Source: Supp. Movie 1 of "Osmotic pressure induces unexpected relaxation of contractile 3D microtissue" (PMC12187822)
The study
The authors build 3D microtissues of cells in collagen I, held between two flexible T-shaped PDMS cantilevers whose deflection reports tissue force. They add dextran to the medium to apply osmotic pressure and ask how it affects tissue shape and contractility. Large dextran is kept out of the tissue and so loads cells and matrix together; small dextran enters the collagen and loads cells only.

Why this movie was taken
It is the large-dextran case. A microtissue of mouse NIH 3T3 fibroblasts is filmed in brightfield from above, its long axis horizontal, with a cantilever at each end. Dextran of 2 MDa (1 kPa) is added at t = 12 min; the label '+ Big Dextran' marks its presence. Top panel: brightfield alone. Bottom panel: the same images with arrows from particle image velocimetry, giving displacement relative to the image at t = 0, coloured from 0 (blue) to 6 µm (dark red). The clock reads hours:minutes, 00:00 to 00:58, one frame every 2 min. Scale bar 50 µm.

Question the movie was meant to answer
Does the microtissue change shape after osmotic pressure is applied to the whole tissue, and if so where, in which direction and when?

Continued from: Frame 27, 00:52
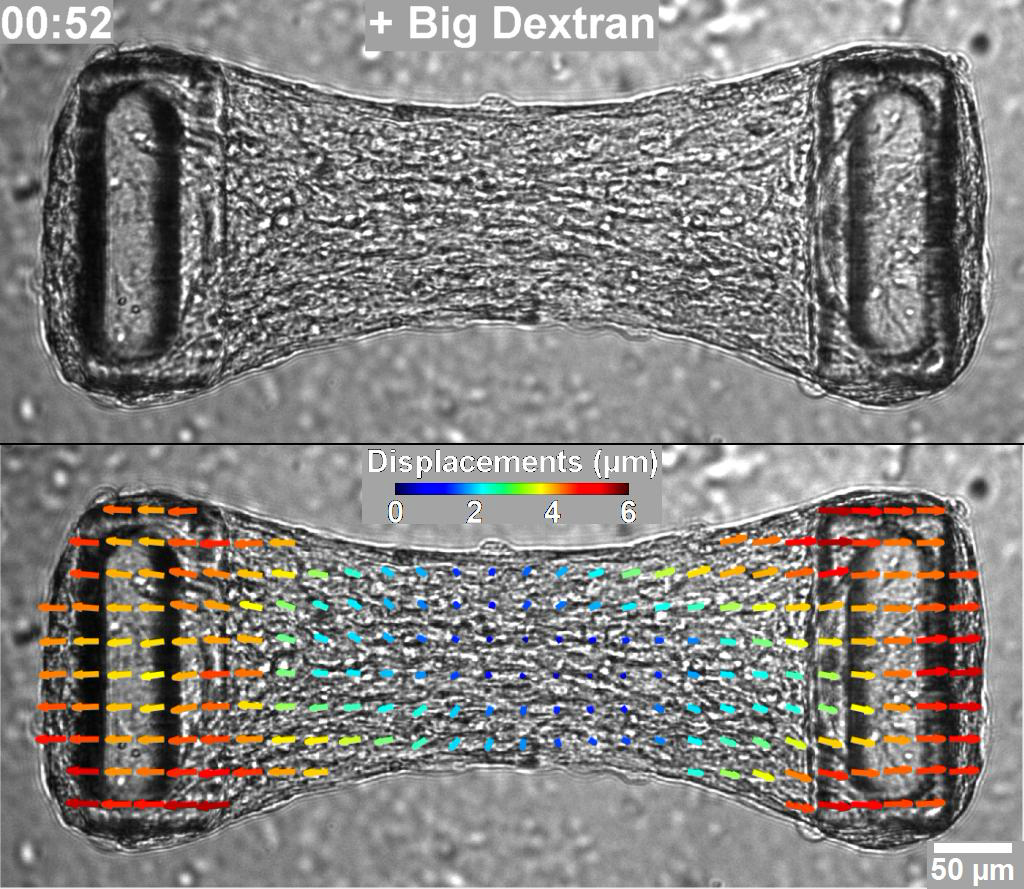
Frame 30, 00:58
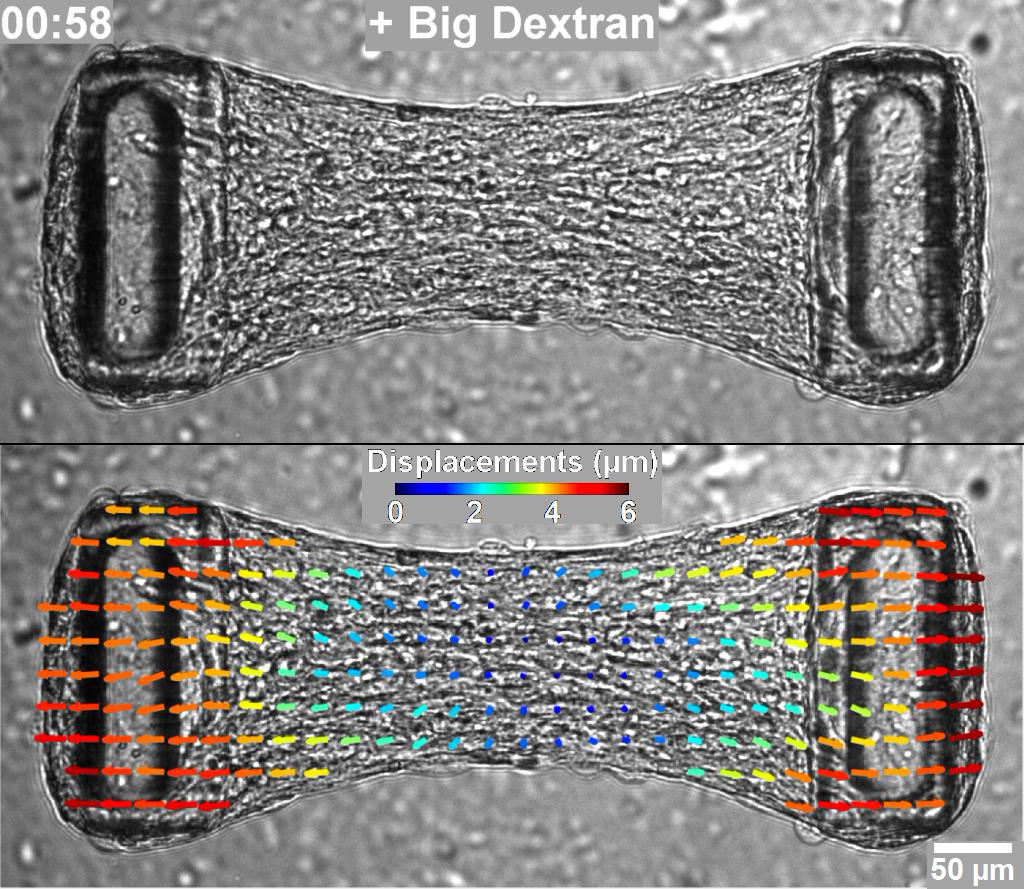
The microtissue ends the movie still in its lower force balance, about 46 minutes after loading, and the fibroblasts have not restored their original tension. Both caps stay roughly 4.5–5 µm outward, and the one that seemed to ease inward has moved no further, so there is no renewed contraction. The waist remains near 140 µm and the centre nearly still. Values near 6 µm have returned behind the opposite cap, but they match the displacement its outer rim already had, so they do not show further recoil.

The shallow bulge already present on one waist margin has deepened a little since 00:52, perhaps a bleb or protrusion of a surface fibroblast, which would mean the cells are still active. On the other margin an older rounded bulge is unchanged, while a small bright body appears just outside the tissue at 00:54 and comes to rest against it; this is probably a loose cell or debris rather than something the tissue made.

Overall, the load caused brief sideways narrowing and, from the same moment, a lengthening that went on after the narrowing reversed and then lasted. Reduced actomyosin pull on the cantilevers is the likeliest cause, although passive stress changes in compressed collagen, and thinning invisible from above, remain possible.

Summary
NIH 3T3 fibroblasts hold collagen I under tension between two elastic cantilevers, so the tissue's concave shape and the cap positions reflect its internal stress. From 00:00 to 00:10 this balance was nearly steady. At 00:12, with 2 MDa dextran present, both flanks had moved inward by about 2 µm, as expected if water is drawn from a matrix that excludes the polymer, and both caps had already moved outward by a little under 1 µm. The waist was narrowest at 00:14, about 7 µm (5%) below its start, and was within about 2 µm of it by 00:20, when the caps had shifted 4–4.5 µm. After slow creep to about 00:28, the tissue stayed roughly 2% longer until 00:58.

Outward recoil of elastic cantilevers means less net pull. Reduced actomyosin contractility, probably triggered by compression of cells with their matrix, best explains the lasting lengthening and the flank relaxation. Passive stress changes in compacted collagen remain possible, as myosin was not measured.

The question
Yes, the microtissue changes shape. It narrows across its short axis (00:12–00:14), at the free flanks and in the layer behind each cap; the flank narrowing largely reverses by 00:20. It also lengthens: both ends move outward from 00:12, fastest until about 00:18, while the centre stays nearly still. The lengthening persists (00:28, 00:44, 00:58).

Where, in which direction and when are clear, since the baseline was quiet and opposite sides moved in opposite directions. The cause is helped by the study's companion movies, one tissue each. Small dextran at the same pressure narrows the tissue briefly but draws the caps inward by 1–2 µm, so adding dextran does not by itself lengthen a tissue. A decellularized tissue under large dextran narrows by only about 1 µm, lastingly, and its caps hardly move. Lasting lengthening thus seems to need live cells compressed with their matrix. Decellularization also removes the cells' tension, so it does not isolate myosin. Volume and thickness cannot be seen from above.

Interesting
Narrowing and lengthening start together but have different fates: one is brief, the other lasts. Fast water loss and a slower contractile drop may overlap. I am fairly sure of the timing, less of the cause. Faster 3D imaging, with and without blebbistatin, would test whether lengthening needs myosin.

Tension does not recover within 46 minutes, although 3T3 microtissues regain their prestress within about 3 minutes after large oscillating stretch is reduced (PMC7203149). Compression may lower their set point, or recovery may be slower than the movie. The absence of recovery is clear, its meaning is not. Dextran washout, longer filming and phospho-myosin staining would help.

The wider ends stretch at least as much as the narrow waist, although a uniform band with the same line force should strain less where it is wide. The less ordered ends may be softer or relax more. My confidence is low, because tracking near PDMS is unreliable. Labelled collagen and nuclei, with local stiffness mapping, would test this.

